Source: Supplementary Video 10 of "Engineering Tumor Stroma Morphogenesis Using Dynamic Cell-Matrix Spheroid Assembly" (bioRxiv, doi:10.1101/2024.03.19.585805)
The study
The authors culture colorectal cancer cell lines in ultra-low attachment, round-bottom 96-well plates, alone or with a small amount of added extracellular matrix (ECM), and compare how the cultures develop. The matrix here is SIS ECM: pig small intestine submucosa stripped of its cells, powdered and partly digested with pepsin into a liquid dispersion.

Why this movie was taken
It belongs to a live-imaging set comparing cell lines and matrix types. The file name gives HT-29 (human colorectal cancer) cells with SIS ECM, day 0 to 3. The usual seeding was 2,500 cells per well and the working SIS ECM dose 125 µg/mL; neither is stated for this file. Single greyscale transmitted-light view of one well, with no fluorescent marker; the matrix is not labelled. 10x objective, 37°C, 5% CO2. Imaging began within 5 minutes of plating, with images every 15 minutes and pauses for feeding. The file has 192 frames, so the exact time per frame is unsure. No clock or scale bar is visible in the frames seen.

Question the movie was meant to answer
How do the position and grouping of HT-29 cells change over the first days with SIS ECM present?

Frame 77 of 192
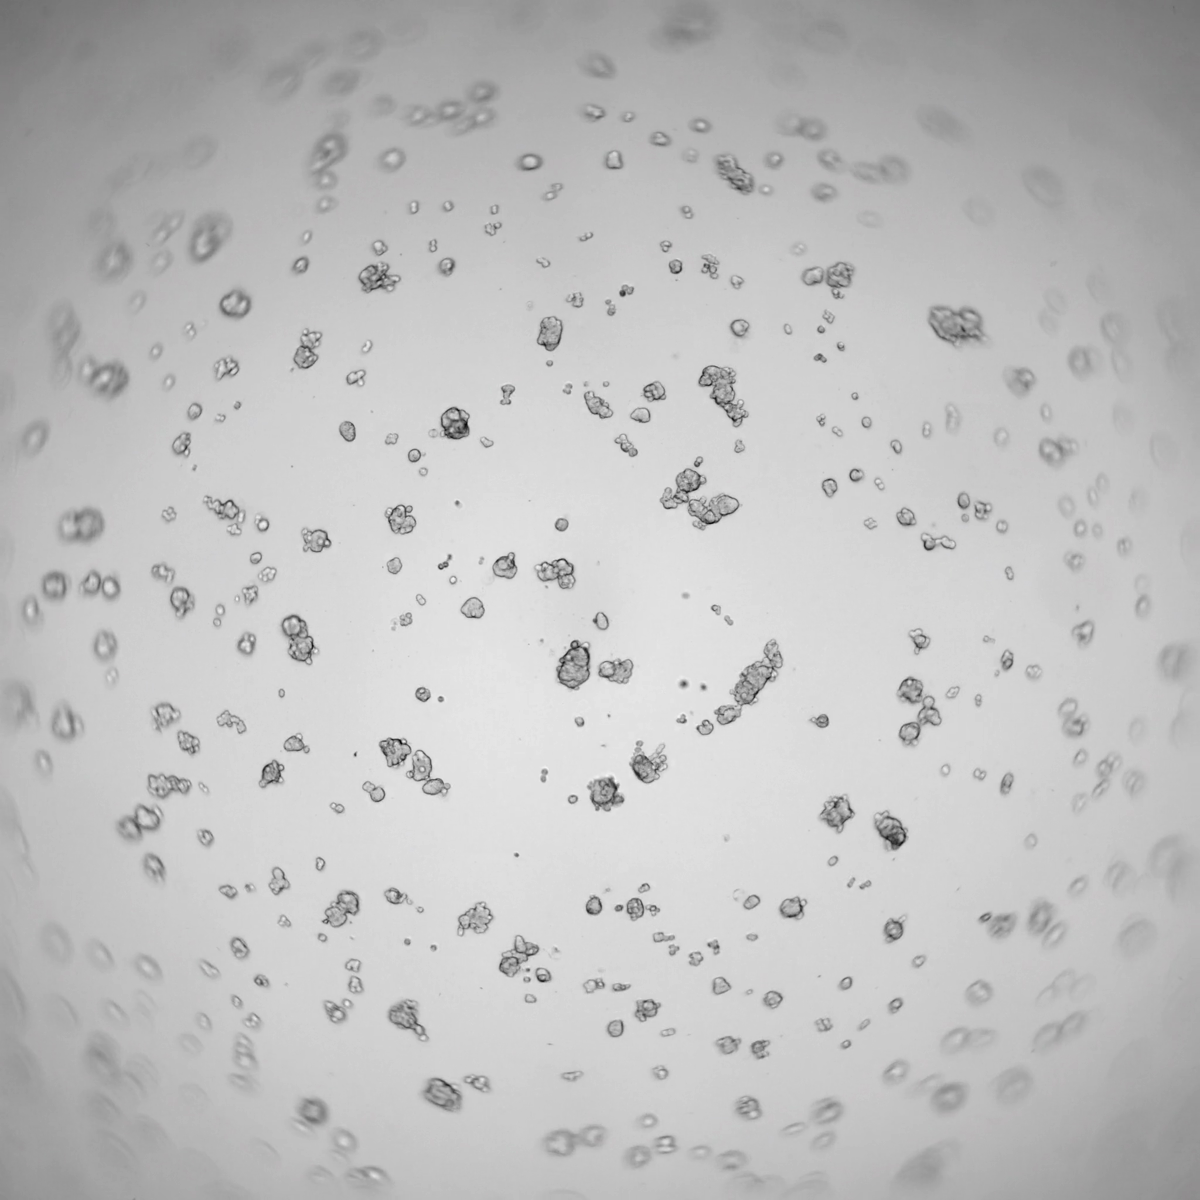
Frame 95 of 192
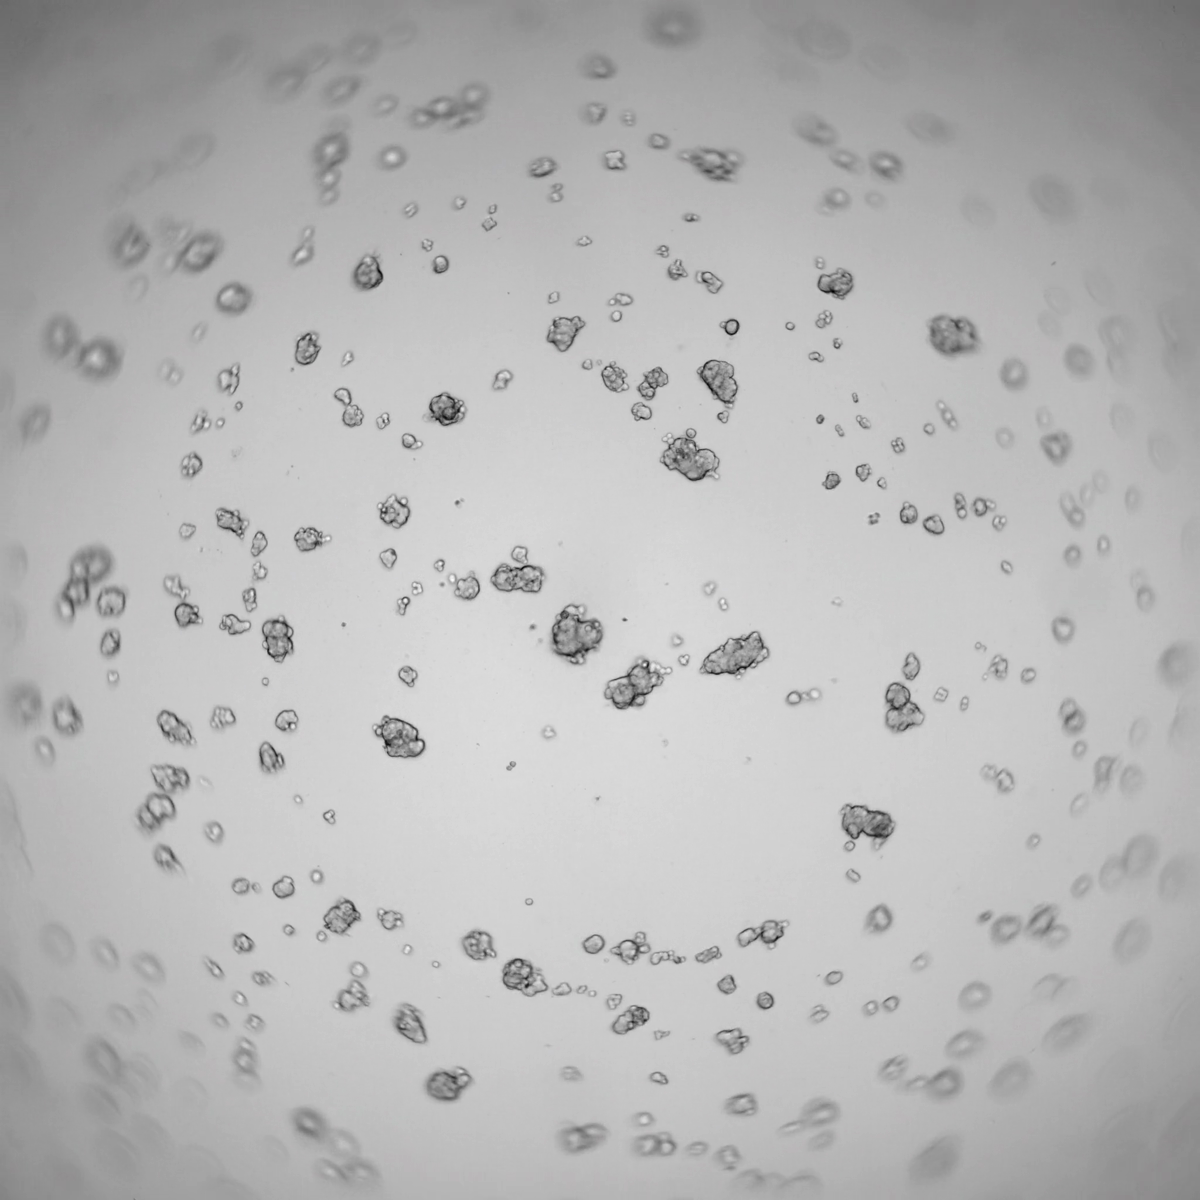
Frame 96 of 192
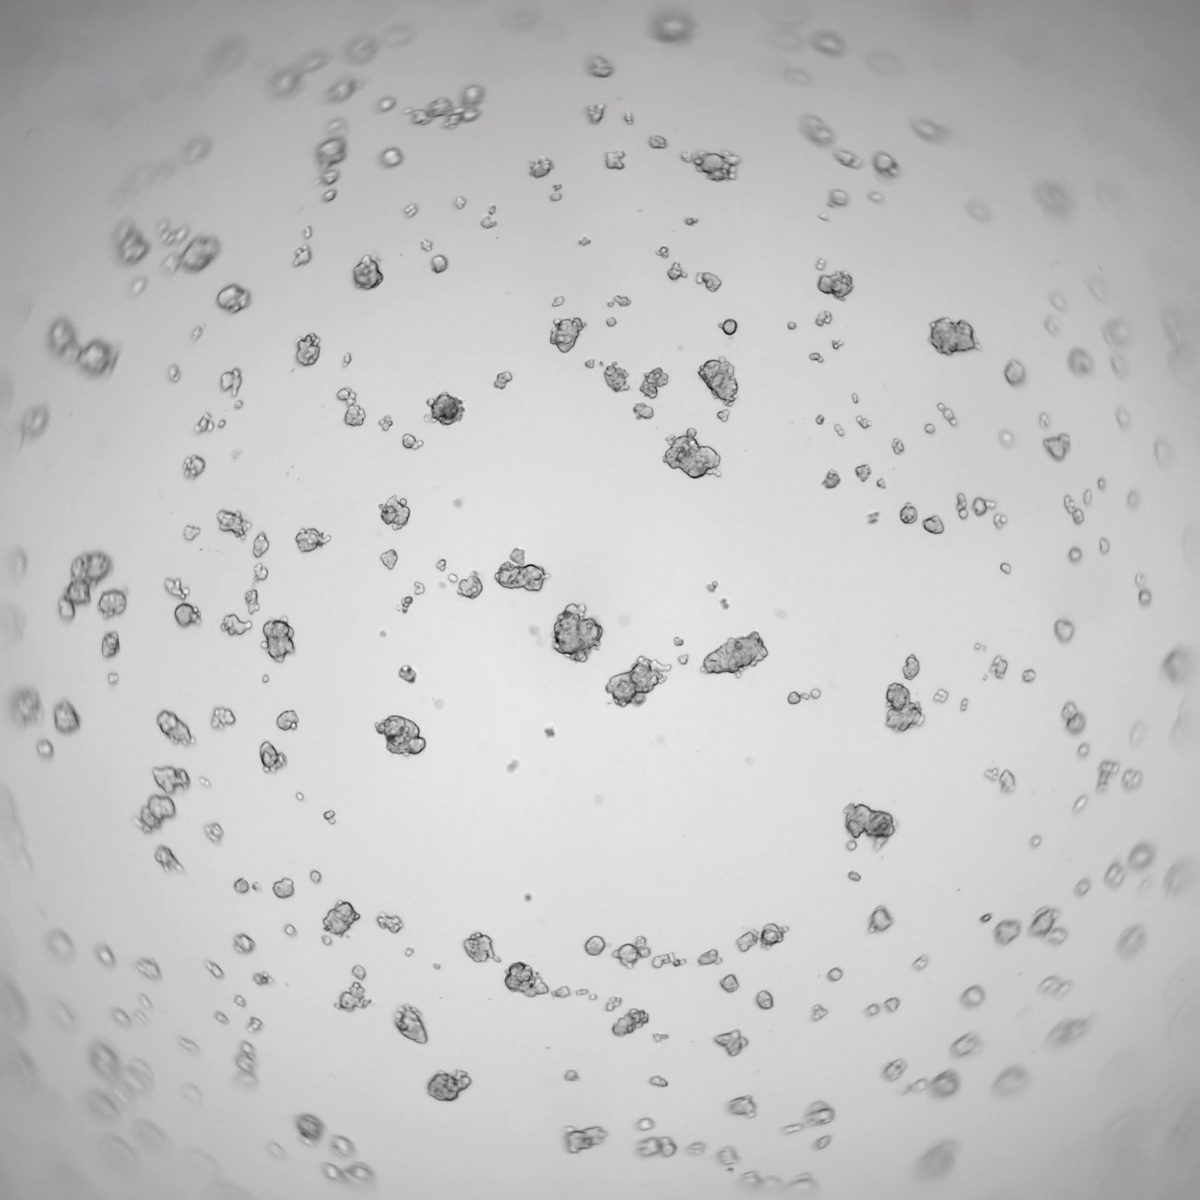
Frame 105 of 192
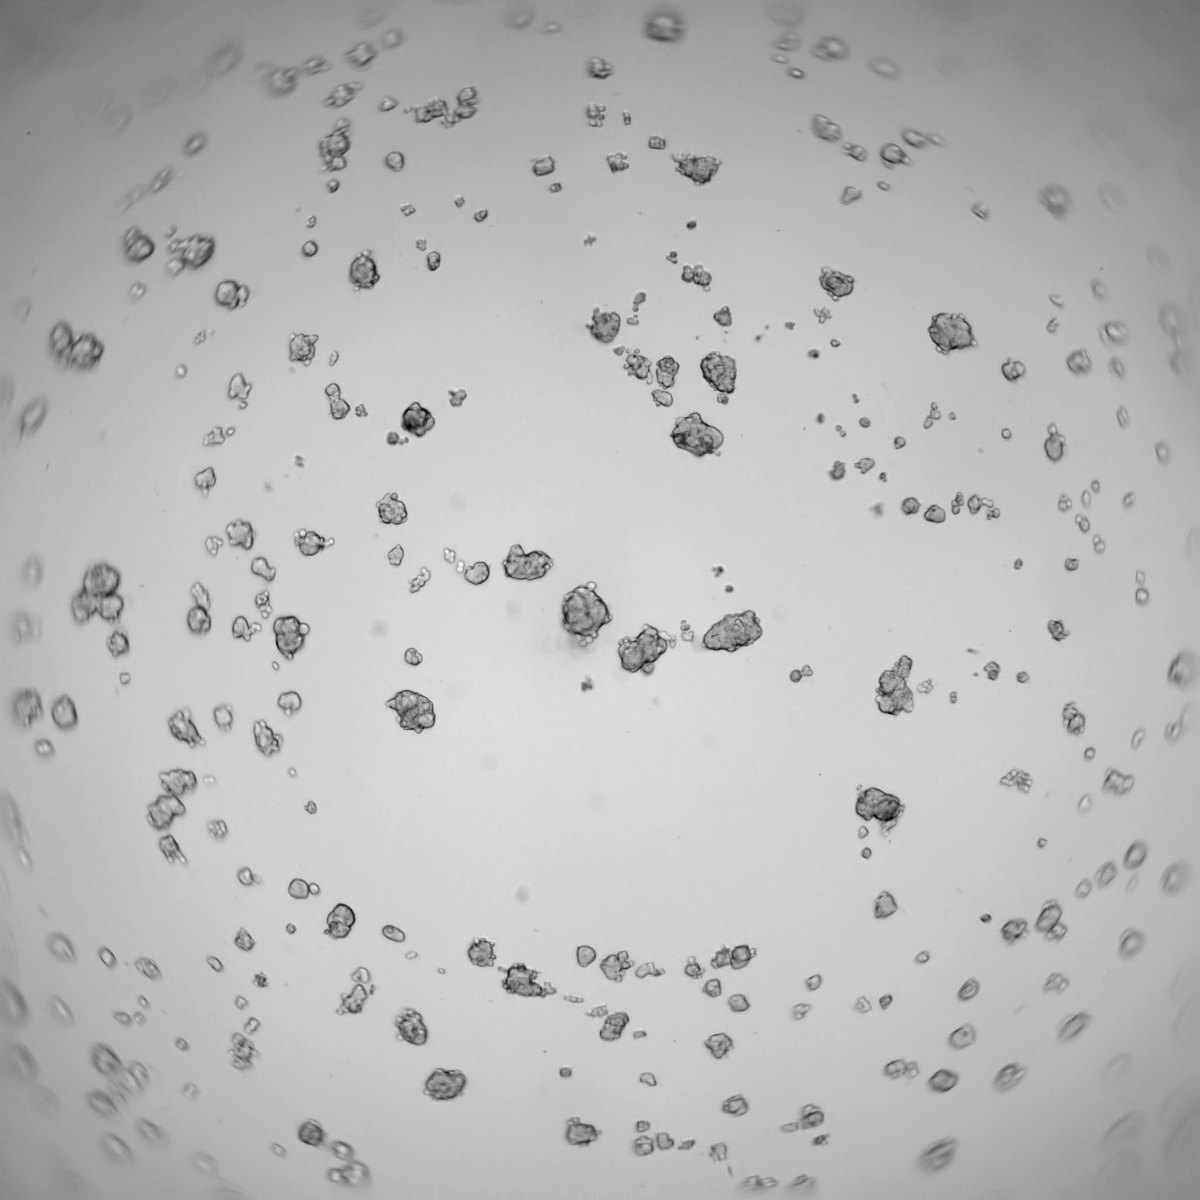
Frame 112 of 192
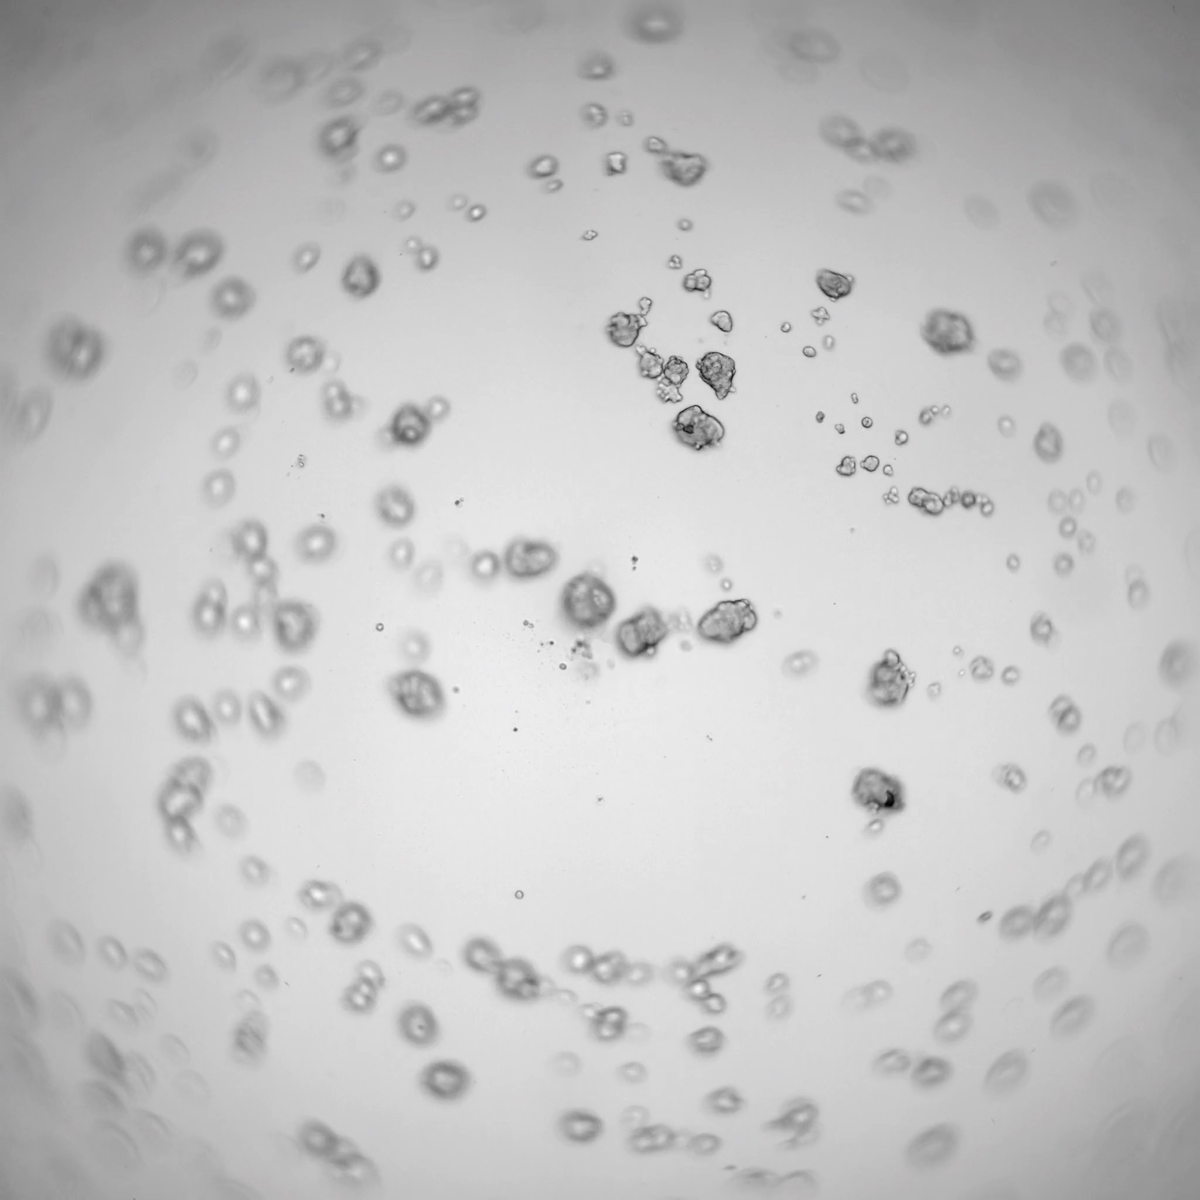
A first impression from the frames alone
The central aggregate starts over the presumed low point, moves off it, and then parks to one side. Seen: around frames 72-82 the large aggregate occupies almost the same place where debris is later seen pooled (frames 110-177). By frames 121-134 it lies roughly an aggregate width away, toward the upper-central group, and it stays off the pile to the end. The debris is fixed in later deep views. Inference: if the pile marks the lowest point, the aggregate moved away from the gravitational minimum and did not return. A gel sagging under weight alone does not explain this, so a directed pull or a held position is favoured. The notes use outward motion of the lower clusters against gravity but do not use this internal reference.

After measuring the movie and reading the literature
Tumour clump drifts off its well's lowest point
In a round-bottomed well with a little added matrix, a clump of bowel-cancer cells that began near the probable lowest point moved sideways along with most of its neighbours and stayed about 60 pixels off that point instead of rolling back, as did the main clump in the two other cell lines given the same matrix.

What cannot be tested here comes first: the matrix is unlabelled, there is no height map, contractility was not blocked, and each condition is one well. The cause is therefore inferred.

Cells in a round-bottomed, non-adhesive well should slide to the lowest point, and the paper describes matrix-supplemented clumps moving toward the well centre. In this movie one clump does the reverse. The central HT-29 aggregate lies 18-35 px from the later debris pile at frames 72-82, moves about 88 px up the image by frame 134, and stays 58-63 px from the pile to the end. A spot on the well stays put in 8 of 8 checks over frames 90-117, which rules out a stage shift for most of the move. The pile is probably near the low point: a cells-alone spheroid in another well sits about 23 px away.

The same outcome appears in 2 of 2 other SIS ECM movies. In CT26 a pellet stays in place while the main mass ends about 300 px away; in MC38 the fused mass ends about 165 px from a small speck, though fusion accounts for part of that. In 3 of 3 HT-29 controls it is absent: cells alone stay central, Matrigel objects near the low point move inward (5 of 5), and collagen I barely moves.

The aggregate is not singled out. Of 9 tracked objects within 150 px of the pile, 7 shift upward, and near pairs move in similar directions (cosine 0.66 under 80 px), fading to zero beyond 160 px. But only 5 of 9 move away from the pile, and 3 move toward it. Debris and aggregates are in different focal planes. I infer that linked neighbours carry the clump and hold it above the floor.

I first favoured a tear opening in a sheet. Measured, the gap is one-sided: above it 9 of 9 objects move outward, elsewhere 13 of 25. A shuffle test finds organised outward motion in the main movie and CT26 (p = 0.010 and 0.005), borderline in MC38 (0.055) and not in the Matrigel or collagen I controls, but it ignores natural neighbour coherence. Local pulling between clumps explains the main movie about as well.

Fig 3b shows an empty centre without comment, and Fig S3a shows that HT-29 with SIS ECM becomes one mass by day 10, so this is a passing phase. Contractile holes that make clusters are known in smooth muscle sheets. What remains new is the off-centre phase with a low, non-gelling matrix dose.

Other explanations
1. Aggregates pulling nearby partners through fibres, without a continuous sheet tearing: about 0.35, overlapping the carried-and-held account. For: one-sided motion, coherence only under about 160 px, fusion with neighbours into a row. Against: does not by itself explain objects below the gap moving the other way (5 of 10).

2. The low point lies under the final position: about 0.12 for the main movie (offset only about 60 px, no z-map). Against: cells-alone spheroid about 23 px from the pile; CT26 offset about 300 px and MC38 about 165 px from their pellets.

3. Stage or registration shift: about 0.02 (fixed spot 8 of 8).

4. Plate motion or currents: about 0.05. The authors report that plate movement may slow assembly, but debris stays put while aggregates move.

5. Crawling on the non-adhesive plastic: about 0.03; aggregates are out of the debris focal plane.

6. Gel sagging under weight: about 0.03; motion is away from the inferred low point.

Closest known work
PMC10008632 is the nearest opened paper (passages): smooth muscle sheets open a contractility-induced hole, retract and form clusters. Same: gap, retraction, fusion. Differs: adherent contractile cells on a flat surface. What is left as new: tumour clumps with a non-gelling dose of added matrix, in a non-adhesive bowl, ending off the inferred low point.

PMC11188064 (the source preprint, read by DOI): same movies, mesh hypothesis and inward motion; no outward or off-centre phase described in the passages read.

PMC3382645 (abstract only): smooth muscle cells displace collagen fibres to 300 µm or more; gelled collagen.

PMC7181791 (abstract only): cell-laden collagen guided by a ramp in a well; different purpose.

PMC11508842 (abstract only): collagen I in medium stimulates endothelial aggregation in U-bottom wells; no displacement reported in the abstract.

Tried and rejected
First centroid chain jumped to merged neighbours after frame 96; replaced by template tracking. Global affine fit gave meaningless fixed points. Focus-versus-radius test of a flattening layer was inconclusive. Fixed-spot checks at frames 82 and 86 latched onto an aggregate, so only 90-117 count. First Matrigel tracking failed on a sharpness cut-off and was rerun. A growing empty circle is not specific: Matrigel shows it too. Evenly opening gap: tested and not supported in the main movie, motion is one-sided. 'Neighbours flee the low point': tested and not supported, 5 of 9 away and 3 toward. My earlier statement that MC38 was equivocal was by eye; measured, it ends off its speck.

